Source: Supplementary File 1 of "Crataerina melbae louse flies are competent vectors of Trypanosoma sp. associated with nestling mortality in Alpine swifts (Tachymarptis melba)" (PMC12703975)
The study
Alpine swift nestlings in Switzerland have been dying with a blood infection by an avian Trypanosoma. The swifts carry blood-feeding Crataerina louse flies. The authors collect flies from birds and nests, identify them by wing form and DNA barcode, and look for trypanosomes in them by microscopy and PCR.

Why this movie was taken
It belongs to the microscopy of fresh flies. Flies were dissected within 48 h of collection, and the gut was put on a slide in phosphate buffered saline and viewed under a light microscope. This is an unstained wet mount of the rectal content of one fly, the same one as in Fig. 5 (still labelled 400X). There is no fluorescent marker; grey or violet tints are not labels. It is a single view, filmed with a mobile phone. The small fixed cross is not explained in the paper. No clock or scale bar is visible in the frames supplied, and the frame interval is not stated.

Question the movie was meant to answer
Are trypanosomes present in the fly's rectal content and, if so, what shapes do they have, how are they arranged, and do they move?

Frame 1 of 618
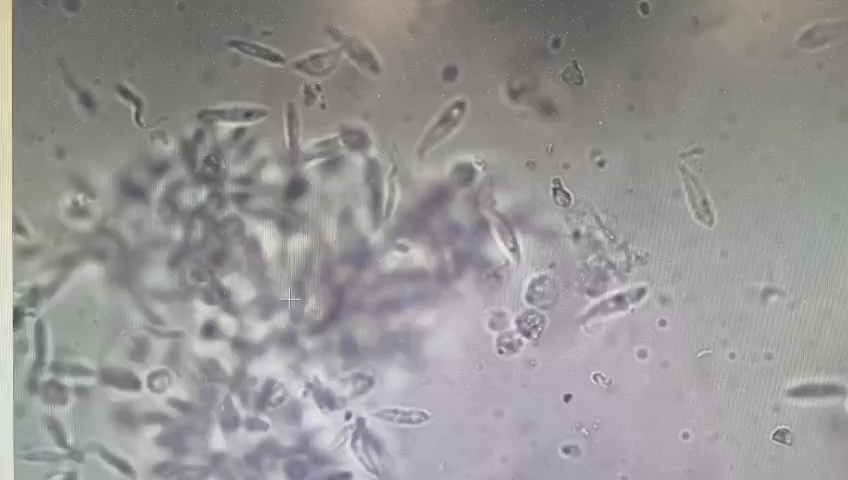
The rectum of this louse fly holds a dense population of elongated flagellate-like cells, consistent with trypanosomes living in its hindgut. Many are broad spindles with tapered ends and a refractile or dark internal spot, too poorly resolved here to call nucleus or kinetoplast. One slender, sinuous cell above the clump trails a thin thread, probably a flagellum, so more than one shape seems to be present. Assigning stages such as epimastigote or metacyclic would need the kinetoplast's position relative to the nucleus.

A trypanosome swims when its flagellum beats and bends the body, usually pulling it flagellum first. In other insect-borne trypanosomes that use the hindgut, dividing epimastigotes anchor to the cuticle lining by the flagellum, and free infective forms appear in the rectum; birds could then be infected by swallowing flies or through fly faeces.

Here many cells lie packed in a thick, partly out-of-focus mass, some radiating from shared centres like rosettes, while others lie singly in the saline. The clump may reflect flagellar adhesion, incomplete separation after division, or trapping in gut material. The rounded granular cells beside it could be rounded parasites or fly cells. Motility, which would show the parasites are alive, cannot be judged from one frame.

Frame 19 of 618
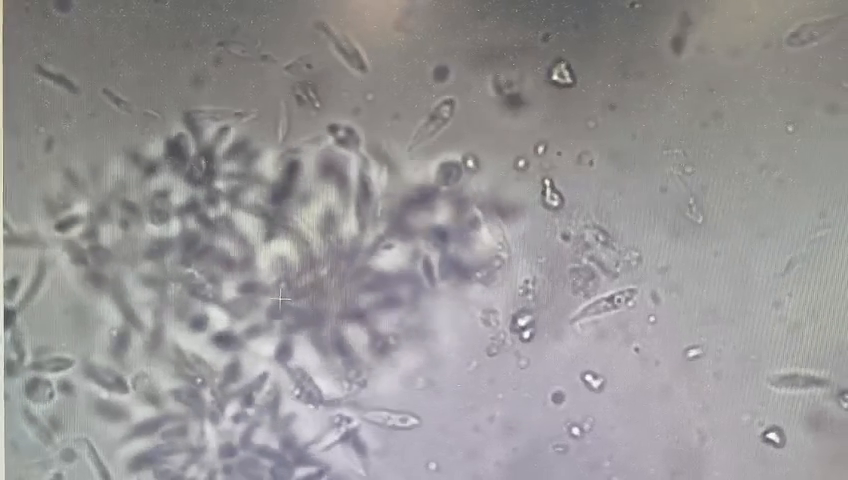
The trypanosome-like cells are alive: slender ones bend and reorient within a few frames, which fits a beating flagellum and answers the motility question left open earlier. The sinuous cell above the clump has straightened with its thread still trailing, and its slender neighbour has swung round. A small curved cell at the clump's lower edge flexed repeatedly before leaving view, and another changed shape in the open saline. Neighbouring broad spindles stay nearly in place, so flow alone does not explain this.

At the clump's outer margin, elongated bodies swing to and fro without leaving, so they are probably held at one end or crowded by neighbours. Refocusing late in the interval makes some cells fade and others sharpen, showing parasites stacked at several depths. It also reveals spindles fanning out from common centres, strengthening the rosette reading. Whether flagella point inward, as adhesion or incomplete division might produce, remains unresolved.

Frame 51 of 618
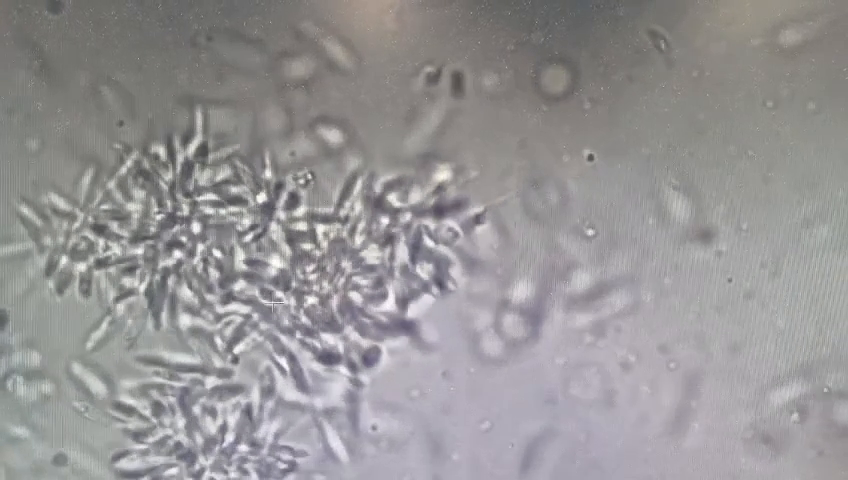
The parasites in the clump are packed into joined rosettes, with spindle-shaped cells radiating from at least two centres in the main mass and from another in the lower cluster. This order appears as focus moves into the clump while the free cells and granular bodies beside it blur, so it is not new assembly. Repeated radial packing makes simple trapping in gut debris less likely and fits cells held together at one end, by flagellar adhesion or incomplete separation after division.

The central rosette's core looks finely speckled, probably where cell ends converge or cells stand end-on. Flagella cannot be traced into it. A thin thread projects outward from the clump's margin; if it is a flagellum, not every flagellum points inward.

Before blurring, the slender cell above the clump bent again, consistent with continued beating. The clump keeps its overall outline, so its cells move little as a group, and no cell clearly detaches.

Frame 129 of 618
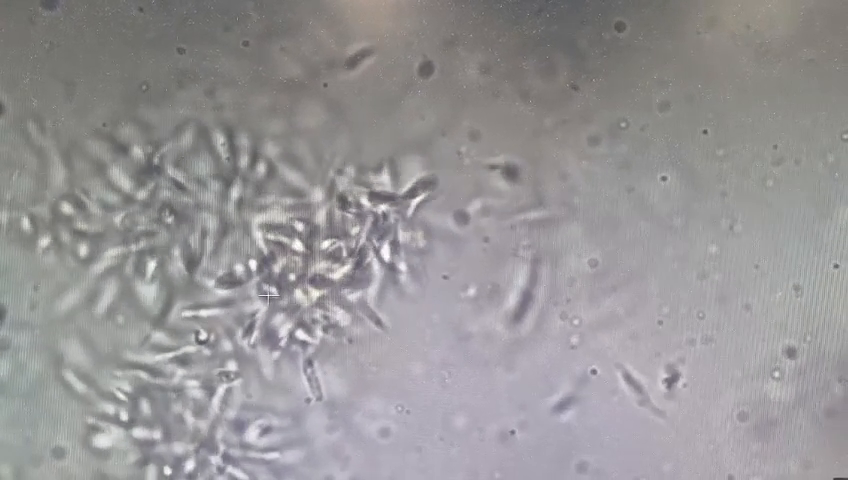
The rosettes are three-dimensional balls of parasites, with spindle-shaped cells pointing outward in many directions. As focus continues through the clump, the central rosette first shows a cluster of small rounded profiles at its core, then cells lying more nearly flat around it, while the neighbouring rosette blurs. The rounded profiles are probably spindles seen end-on, which supports the earlier reading of the speckled core, although truly rounded parasites remain possible. The clump's apparent thinning is mostly this change of depth, not cells dispersing.

A granular spindle at the lower edge keeps its inner end in the clump and its free end in the saline, barely changing angle, so it is probably held at one end. A thread longer than a spindle briefly reaches outward from the opposite margin, but one step later a separate, wavy, slender cell lies just off that margin and goes on changing shape. The thread more likely belongs to such a free swimmer than to a rosette cell, so it says little about which way rosette flagella point. In the saline, a broad spindle and a slender cell hold position once focused, whereas a small dark body near the slender cell shifts and changes outline; whether it is a parasite is unclear.

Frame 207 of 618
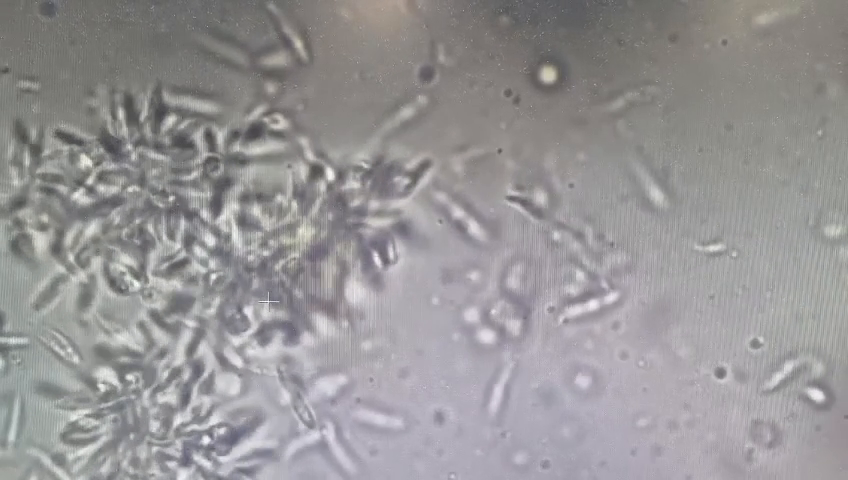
The rosette-held parasites are only part of this population: at the depth now reached, many single trypanosome-like cells lie in the saline around the clump. The broad spindle by the granular patch and the rounded cells near it return where they lay at the start, so these at least are not newly shed. They may have settled near one glass surface, or come loose during dissection.

Mid-interval, the large rosette and the lower one each resolve as a full burst of spindles around a crowded centre, then lose clarity as focus moves on. They keep their form while the clump creeps past the still single cells by roughly a third to a half of a spindle length, which fits cells bound to one another rather than to the glass.

Far from the clump, one elongated cell lies nearly flat, then tilts by about 35 degrees while the rounded body beside it barely moves. A curved extension from its outer end reaches toward that body, so the two may be joined. The tilt fits flagellar propulsion, though no beat is resolved. Most other single cells keep their angle once sharp, so motility is uneven, perhaps reflecting different stages or declining vigour. The rounded cells look like bright globes while out of focus and stay put; rounded parasites and fly cells both remain possible.

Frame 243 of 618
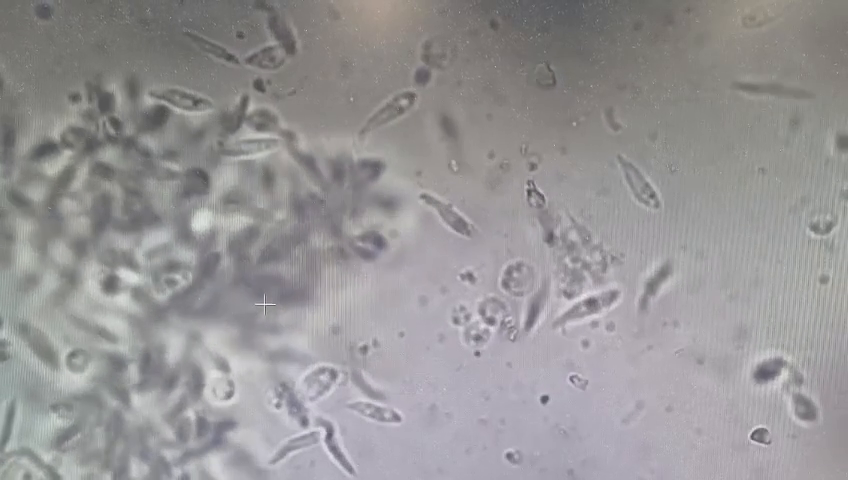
The single parasites differ clearly in behaviour: several slender ones swim while broad spindles beside them lie almost still. One slender cell beyond the granular patch appears to travel away from the clump, another moves back toward it while turning steeply, and a third shifts into place beside the rounded cells. Their differing directions and stationary neighbours fit self-propulsion better than flow, although no beating flagellum is resolved. The difference may reflect life-cycle stage, attachment to the glass or declining health.

Focus has now reached the layer of single cells, and the broad spindles show granular cytoplasm with one or two internal bodies, still not assignable to nucleus or kinetoplast. The rounded cells are granular again, as at the start, but still cannot be told apart as rounded parasites or fly cells.

Below the clump, two slender cells keep a V shape, touching at one end, so they may be adhering or late in division. The rosettes blur from defocus, with no sign of dispersal.

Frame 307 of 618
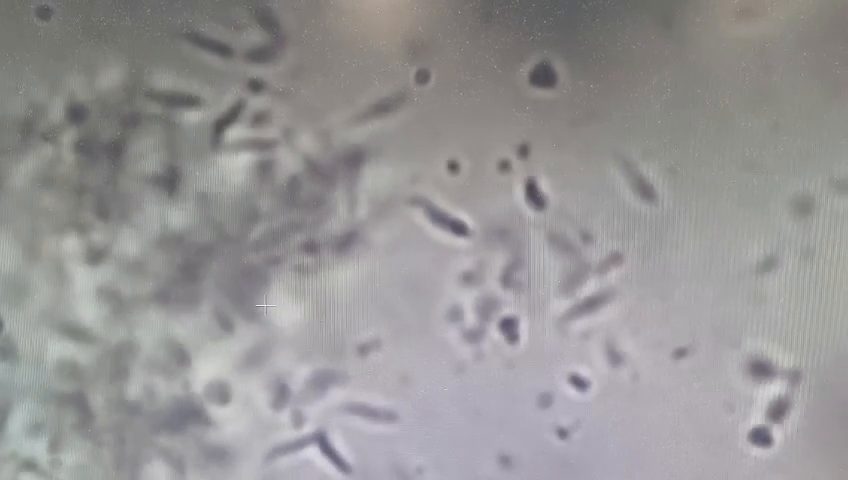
The population's split behaviour persists: a few slender parasites keep travelling while most single cells hold station. The slender cell that lay beyond the granular patch moves steadily past it, by roughly its own length or more, to lie beside and beyond the broad spindle, which barely shifts. Drift should have carried both, so self-propulsion is likelier, though no flagellum is resolved. The slender cell that had come to rest beside the rounded cells is lost early, while they remain legible, so it probably swam off or out of focus rather than settling.

The V-shaped pair keeps its junction and nearly its angle, which fits a firm connection but cannot separate adhesion from late division. Farther out, one of two linked bodies swings slowly around its partner; whether these are parasites is unclear.

The clump dissolves and then partly sharpens again through refocusing, with no visible shedding. The cells' darker, featureless look is also defocus, not death or a change of stage.

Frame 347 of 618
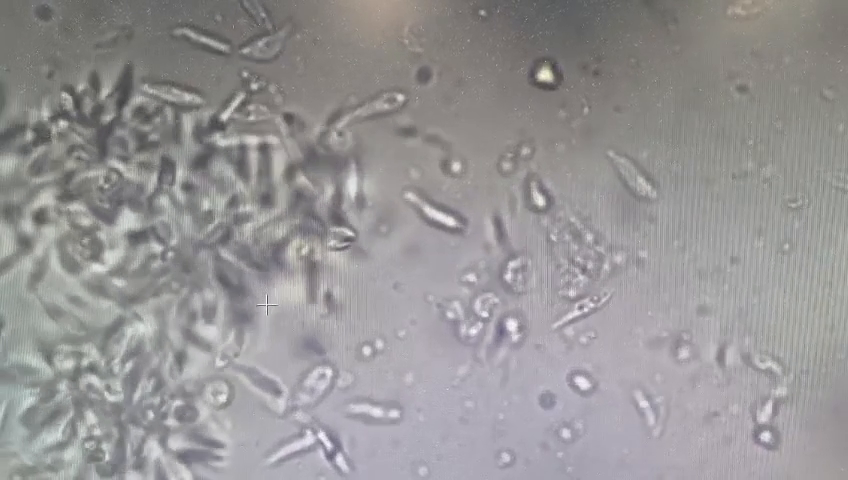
The rosettes have stayed intact: as focus returns, the lower one sharpens with spindles still radiating from a crowded core. It no longer lies where it was last sharp, because the whole clump has drifted past the still single cells by about half a spindle length. Rosettes that drift without coming apart are probably held by bonds between their own cells. Rounded profiles with a small internal body also appear deeper in the main mass; they could be spindles seen end-on or rounded forms.

An oval cell and a slender spindle lie close to the junction of the V-shaped pair, like a loose star. Both stop short of it, however, with only small granules in the gap, and the spindle's other end points to the clump. They are probably neighbours rather than a small rosette, so late division or adhesion still applies only to the pair.

Two slender cells move by about a body length or more in different directions. One, below the granular patch, heads outward, briefly tipping flatter; the other approaches the linked bodies farther out. The broad spindle at the patch and its neighbours hold position, so flagellar propulsion is likelier than drift, though no beat is resolved. One linked body now shows a thin, curved extension, making a flagellate plausible but unconfirmed.

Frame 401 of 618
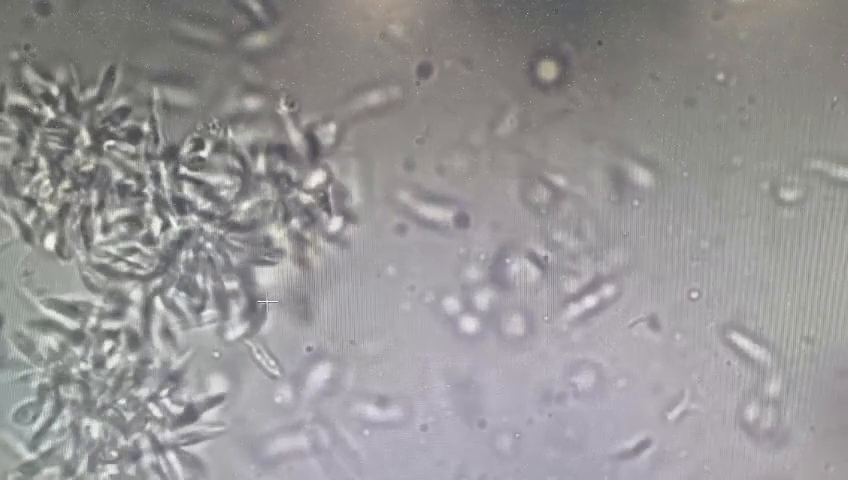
The clump's rosettes are still balls of parasites held together. As focus returns, the upper, central and lower bursts resolve again in the same arrangement, with spindles converging on crowded cores, although the whole clump now lies about a cell length from where its rosettes first came into focus, measured against the still single cells. Around the central rosette some cells now look bowed along its margin, probably bent by crowding. A spindle at the clump's lower edge keeps its inner end against the clump and nearly the same angle, suggesting that one end is held. No cell is seen to detach, and flagella still cannot be traced into the cores.

Farther out, the linked bodies are livelier: the elongated one lies flat, swings steeply upright, then leans back, keeping contact with its rounded partner at one end. This pivoting strengthens the reading of a live, tethered flagellate, though no beat is resolved. A slender cell near the granular patch moves to a rounded cell and appears to curl along its edge, while the neighbouring broad spindles stay put. Their fading is defocus.

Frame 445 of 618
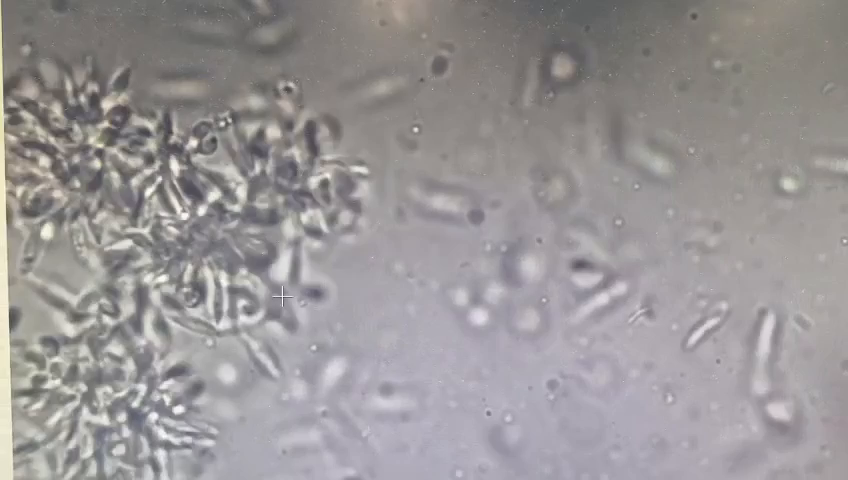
The free parasites are still swimming vigorously while the rosettes hold. A slender cell near the linked bodies turns through upright, nearly end-on and oblique views as it advances by more than its length to lie beside them. Another slender cell leaves past the edge of view in the opposite direction, so flow cannot easily explain both. The cell that had curled along a rounded cell moves off it toward the neighbouring broad spindle, so that contact was temporary.

The elongated linked body tips, foreshortens and swings upright again, with one end staying at its rounded partner. Repeated pivoting fits a tethered flagellate, though adhesion and late division remain possible.

As focus moves through the clump, its outer side resolves into another probable rosette. Rounded profiles with an internal body lie among the spindles of the central one, and a curled cell appears at its edge. Most may be spindles seen end-on, but truly rounded forms are possible. The basal spindle at the lower edge keeps its angle, and no shedding is visible.

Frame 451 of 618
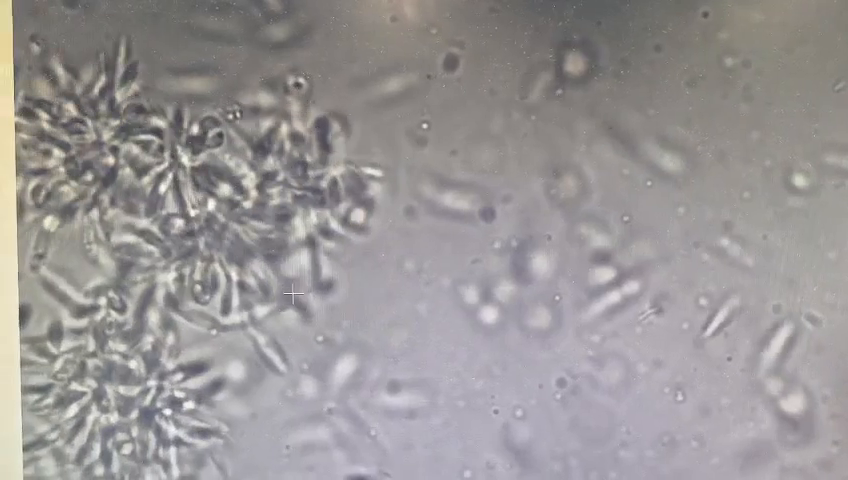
The rosettes hold together while the tethered and free parasites keep changing angle. As focus shifts slightly through the clump, more outward-pointing spindles show at the margins of the upper and lower rosettes, so these are cells at another depth, not new recruits. The curled cell at the central rosette's edge is no longer visible; uncurling or defocus could explain that. The basal spindle keeps its attachment and angle.

The elongated linked body leans over and looks shorter, still touching its rounded partner, which adds to the evidence for a live cell pivoting on one held end. Two slender cells, one beside a granular round cell and one beside a broad spindle, have tilted while those neighbours kept place, so the fluid did not simply carry everything along. The slender cell near the linked bodies barely advances in this interval.

All this motion arrives in one step, because the recorded picture renews only about every four frames throughout the movie. A beating flagellum is therefore probably sampled too sparsely to follow, and neither beat rate nor a lasting pause can be judged from so short an interval.

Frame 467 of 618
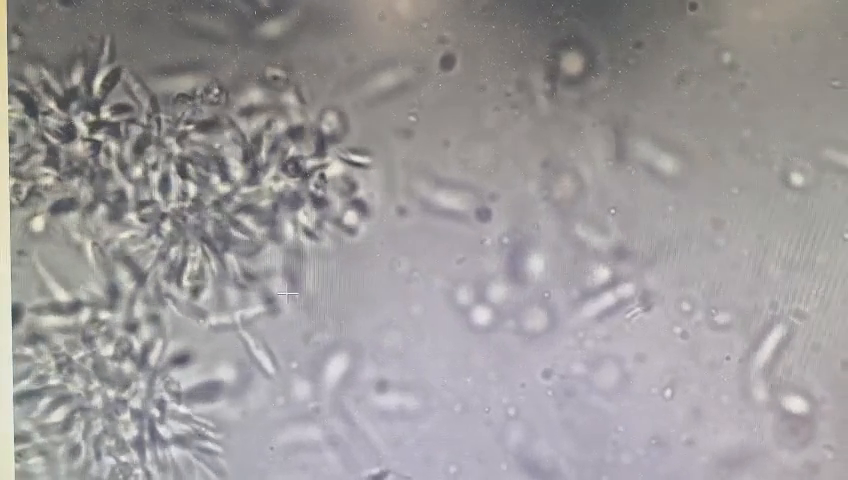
The parasites stay anchored in rosettes while cells farther out keep tipping and pivoting. As focus passes through the upper rosettes, dark oval and spindle-shaped cells replace the earlier view around crowded cores, so this is another layer rather than regrouping. The basal spindle at the lower edge keeps its angle, but its inner end now appears to meet a pale elongated cell, so it may be joined to a neighbour rather than directly to a core. A body projecting from the clump's outer margin shortens, blurs and vanishes; tipping, departure and defocus cannot be separated.

In the linked bodies, the elongated cell leans over, rights itself and develops a bent lower end. Its "rounded" partner also changes, looking like a tilting oval, so it is probably another mobile cell seen foreshortened. Contact between them is less clear at the end. The slender cell nearby early loses its elongated profile, leaving small, faint bodies, which fits turning nearly end-on or swimming out of focus, while the broad spindles hold position.

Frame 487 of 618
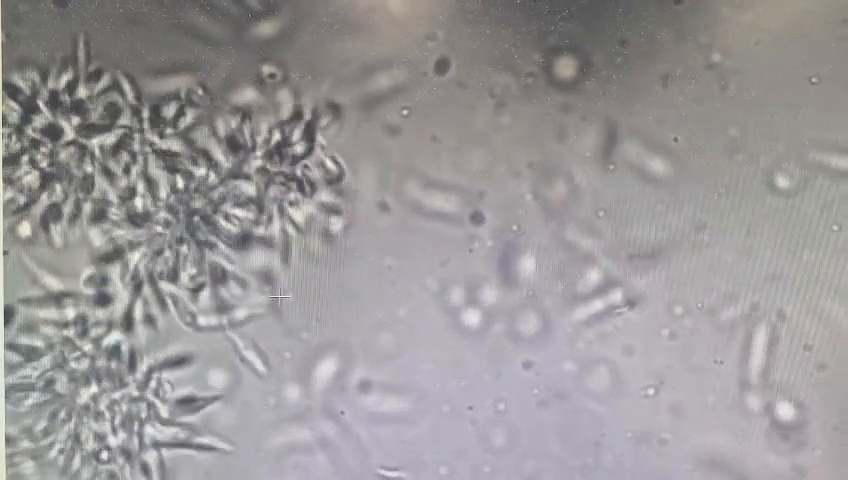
The rosettes remain anchored, and their outer cells now show how they are built. As focus shifts, the lower rosette's spindles resolve as bodies tapering to sharp points in the saline, with their blunter parts toward the crowded core and no long flagellum visible beyond most tips. In other trypanosomatids, rosette cells often face inward by the flagellum. These tips fit that arrangement, but a fine flagellum could be unresolved.

The basal spindle keeps its angle, and the pale cell it meets now appears to join a slender, bowed cell reaching toward the central rosette. The basal spindle is therefore probably held through a chain of neighbours. A small ring-like profile appears late between the rosettes and then changes; a curled cell, an end-on view and a focus effect are all possible.

In the linked bodies, the elongated cell rocks upright, leans and rights itself while its partner alternates between oval and rounded. Their ends appear to meet again, so the earlier loss of contact was probably only apparent or brief.

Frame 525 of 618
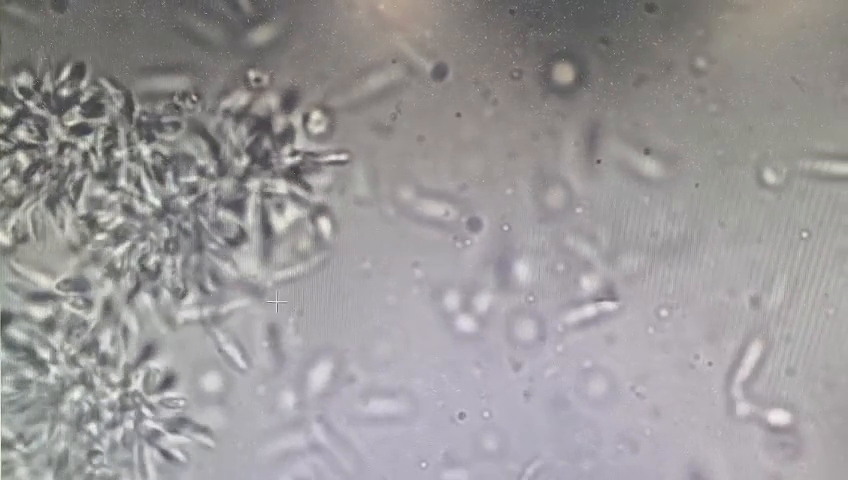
The rosettes stay intact, but their outer cells are less uniform than the last note suggested. As focus moves, the lower rosette's sharp outward points give way to blunter, oval ends around the same crowded core. Those points therefore cannot be assumed for every cell, and they are weaker evidence that flagella face inward. Foreshortening or different forms could explain the blunt ends.

The central rosette blurs, then resolves again as spindles around its core. At the outer margin, a straight, narrow cell comes to project into the saline from mid-interval, and bowed cells later outline a clear gap. Focus, or bending of held cells, could reveal these; no cell is seen to detach. The basal spindle keeps its angle but travels with the clump, by about a quarter of its length, past single cells that stay still, so it is held to the clump rather than to the glass.

In the linked bodies, the elongated cell leans, partly rights itself, then leans again. Its lower end finally bends through a small knob to its now oval partner, making a physical link clearer. Adhesion, incomplete division and a flagellar connection all remain possible. Most nearby broad spindles hardly move.

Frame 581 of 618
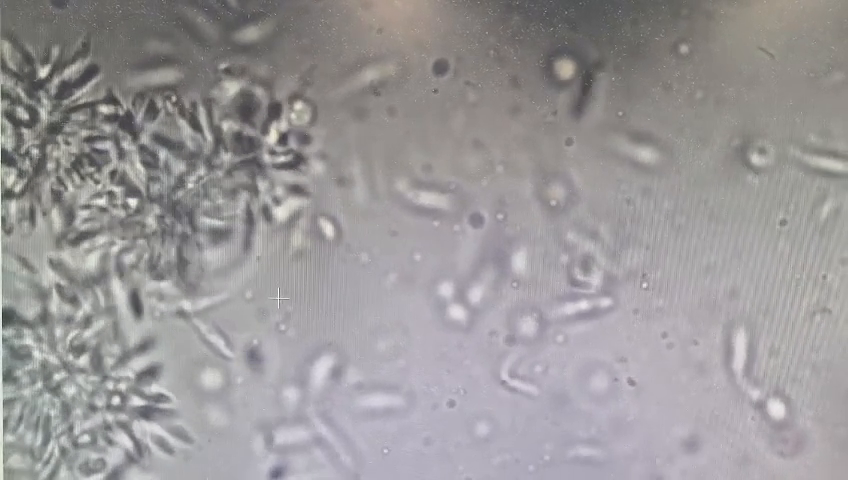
A free parasite gives one of the clearest views of body bending here: a slender cell enters from beyond the lower edge of view, advances about its own length, straightens, then folds into a hook while nearby cells barely shift. That fits flagellar swimming, although no flagellum is resolved. Another narrow dark cell steadily approaches a still refractile globe.

In the linked bodies, the elongated cell shortens, then swings upright. Its tapering, curved lower end finally meets the rounded partner, and the small knob is no longer distinct, so the link persists but is still not identified.

The clump moves on by about a third of a spindle length past the single cells, and the basal spindle goes with it at nearly the same angle, supporting mechanical attachment. The central rosette resolves radially, then blurs with refocusing. At the outer margin a bright oval body sits at the end of the bowed outline for most of the interval, then turns and steps outward late on, and lies clear of the clump as the margin recedes. This is the best candidate for a cell leaving the clump, but a separate cell that merely overlapped the edge would look the same.

